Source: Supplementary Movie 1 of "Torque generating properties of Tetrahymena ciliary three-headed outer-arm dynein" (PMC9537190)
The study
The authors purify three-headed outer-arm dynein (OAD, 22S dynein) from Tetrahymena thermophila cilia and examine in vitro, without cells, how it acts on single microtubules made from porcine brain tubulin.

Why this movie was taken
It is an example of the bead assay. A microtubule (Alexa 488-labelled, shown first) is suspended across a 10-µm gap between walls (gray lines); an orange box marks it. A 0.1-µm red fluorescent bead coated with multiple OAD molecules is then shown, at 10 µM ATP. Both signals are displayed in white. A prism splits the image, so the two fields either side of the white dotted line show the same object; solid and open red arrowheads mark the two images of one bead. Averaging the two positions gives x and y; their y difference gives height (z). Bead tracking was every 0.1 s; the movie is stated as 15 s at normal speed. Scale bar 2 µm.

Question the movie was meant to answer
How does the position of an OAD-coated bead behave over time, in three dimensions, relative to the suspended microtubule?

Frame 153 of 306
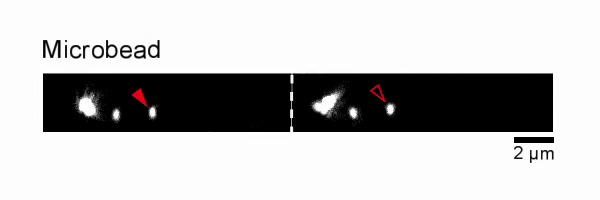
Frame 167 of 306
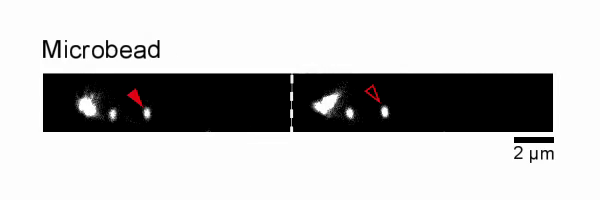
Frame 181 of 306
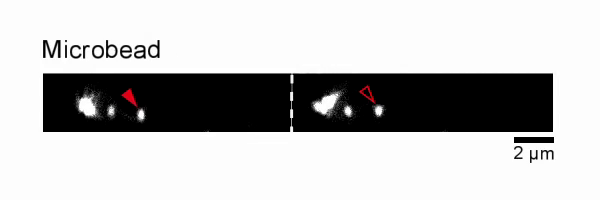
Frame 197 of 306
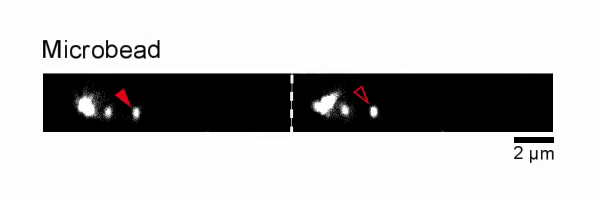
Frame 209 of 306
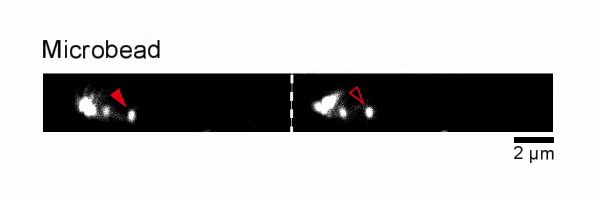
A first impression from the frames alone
Bead circles the track in one sense, about four turns with a pitch a little under 0.5 µm. Seen: sideways position and image separation (height) rise and fall in turn, always in the same order, about four times over roughly 1.9 µm by the drawn scale bar. Known: supertwist of 12- to 14-protofilament microtubules is absent or several micrometres long, so the track lattice does not readily explain so short a turn. Inference: OADs freed from the axoneme sidestep with a consistent bias, giving a torque component as well as sliding. Handedness is not readable because the sign of height is not given.

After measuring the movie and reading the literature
Dynein-coated bead spirals around a microtubule; already published
One tracked bead carried by ciliary outer-arm dynein really does spiral about four times around its microtubule in one direction, but this is the paper's own headline result, and the turn length is about 0.61 micrometres because the movie's scale bar is drawn too long.

The first reader saw a dynein-coated bead circle its microtubule about four times in one sense. For that one bead it is correct. Tracking both prism images gives 4.2 net turns between frames 134 and 238, with sideways position and image separation a quarter-cycle apart and 87% of angular steps in one direction. A second fitting method gives the same count, with never more than 0.13 turn backwards. The swings are about ten times the jitter of stuck beads, and random-motion nulls rarely turn as far (p=0.0002-0.004, for a window chosen after the fact).

The pitch needs correcting. The 2-um bar is 40 px but the 10-um gap only about 158 px. By the gap, one turn takes 0.61 um at 0.49 um/s; by the bar, 0.48 um. The paper gives 0.62 um and 0.50 um/s for this bead, so the reader's 'under 0.5 um' comes from a mis-sized bar.

The explanation, a sidestep bias giving torque, is the authors' own. Fig. 1c-g plots this bead as a right-handed helix and Fig. 2 shows 32 of 32 beads turning the same way; I did not re-measure those. Supertwist is 7-8 um or absent in this preparation, too long to matter. What remains untested is the cause: I found no no-ATP, single-headed or polarity-marked control, so the interpretation is only partly supported. Cytoplasmic dynein makes helices of similar pitch but either hand; kinesin-6 makes left-handed ones.

Three measurements are weaker or cut against a tidy story. In its first 4.6 s the same bead advances about 1.2 um at half speed without a significant helix; the estimate runs from 0.1 to 1.4 turns in the later sense, depending on axis and tracker, so I claim neither rotation nor its absence. Fig. 1c-g appears to cover only the later part (inferred from a matching bump). The unmarked bead turns the same way but not beyond chance (p=0.04-0.12). And at x=115-128 px the two beads' paths nearly coincide, about 5-6 s apart, which would matter if the track set the path; but another shift fits almost as well and the paths part on either side.

Verdict: real for 1 of 2 beads measured here, and already the source paper's main result. The listed Supplementary Figures were not available to read. Value as a new finding: low.

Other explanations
1. Supertwist of the track (about 2%): 7-8 um or none in this preparation, 4.0 and 6.4 um in another source, against 0.61 um here.
2. Tracking, drift, prism or display artefact (about 2%): the stuck cluster does not cycle, and a second fitting method gives the same 4.16 turns.
3. Random wandering around the track (about 1%): p=0.0002-0.004 for this bead, window chosen afterwards; 32 of 32 beads share one sense in the paper.
4. A path fixed by the track, such as a bent, supercoiled or bundled microtubule (about 10% as a contributor): at x=115-128 px the two beads' paths nearly coincide about 5-6 s apart (phase offset mostly 0-40 degrees). Against: only 2nd of 108 autocorrelated shifts, a 42-px shift fits almost as well, phases part by 50-140 degrees outside that stretch, turns over the shared segment differ (1.34 against 1.69), and the authors say they excluded bundled, fluctuating and crossed microtubules.

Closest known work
PMC9537190 (source, opened): identical bead, observation and interpretation, calibrated. Nothing in the finding is left as new beyond the corrected pitch from the movie's scale.

PMC4137274 (opened): cytoplasmic dynein beads on microtubule bridges, mean pitch 591 nm, independent of supertwist. Differs: both handednesses, occasional switching.

PMC7876049 (opened): kinesin-6 MKLP1 beads in the same 3D assay, 0.8 um pitch, same supertwist argument. Differs: left-handed, plus-end motor.

PMC9767927 (opened): kinesin-coated gold nanorods on suspended microtubules, 0.69 um pitch. Differs: kinesin, yaw measured.

Earlier OAD corkscrewing of gliding microtubules (right-handed, 0.76 um) is known to me only as cited in the source, not opened.

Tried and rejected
- Drift or jitter: stuck cluster flat.
- Centroid bias from saturation: saturation-aware Gaussian refit gives the same 4.16 turns and 9.5 px period.
- Chance circling: phase-randomised and AR(1) nulls.
- Scale bar as ruler: conflicts with the stated gap and published pitch.
- Path locking between the two beads: 2nd of 108 shifts, diverges outside x=115-128 px; not claimed.
- A non-rotating start: the estimate runs from -0.13 to -1.37 turns by axis and tracker; not claimed.
- Second bead as an independent repeat: p=0.04-0.12; not claimed.
- Frames after about 240: bead merges with the bright cluster; not counted.

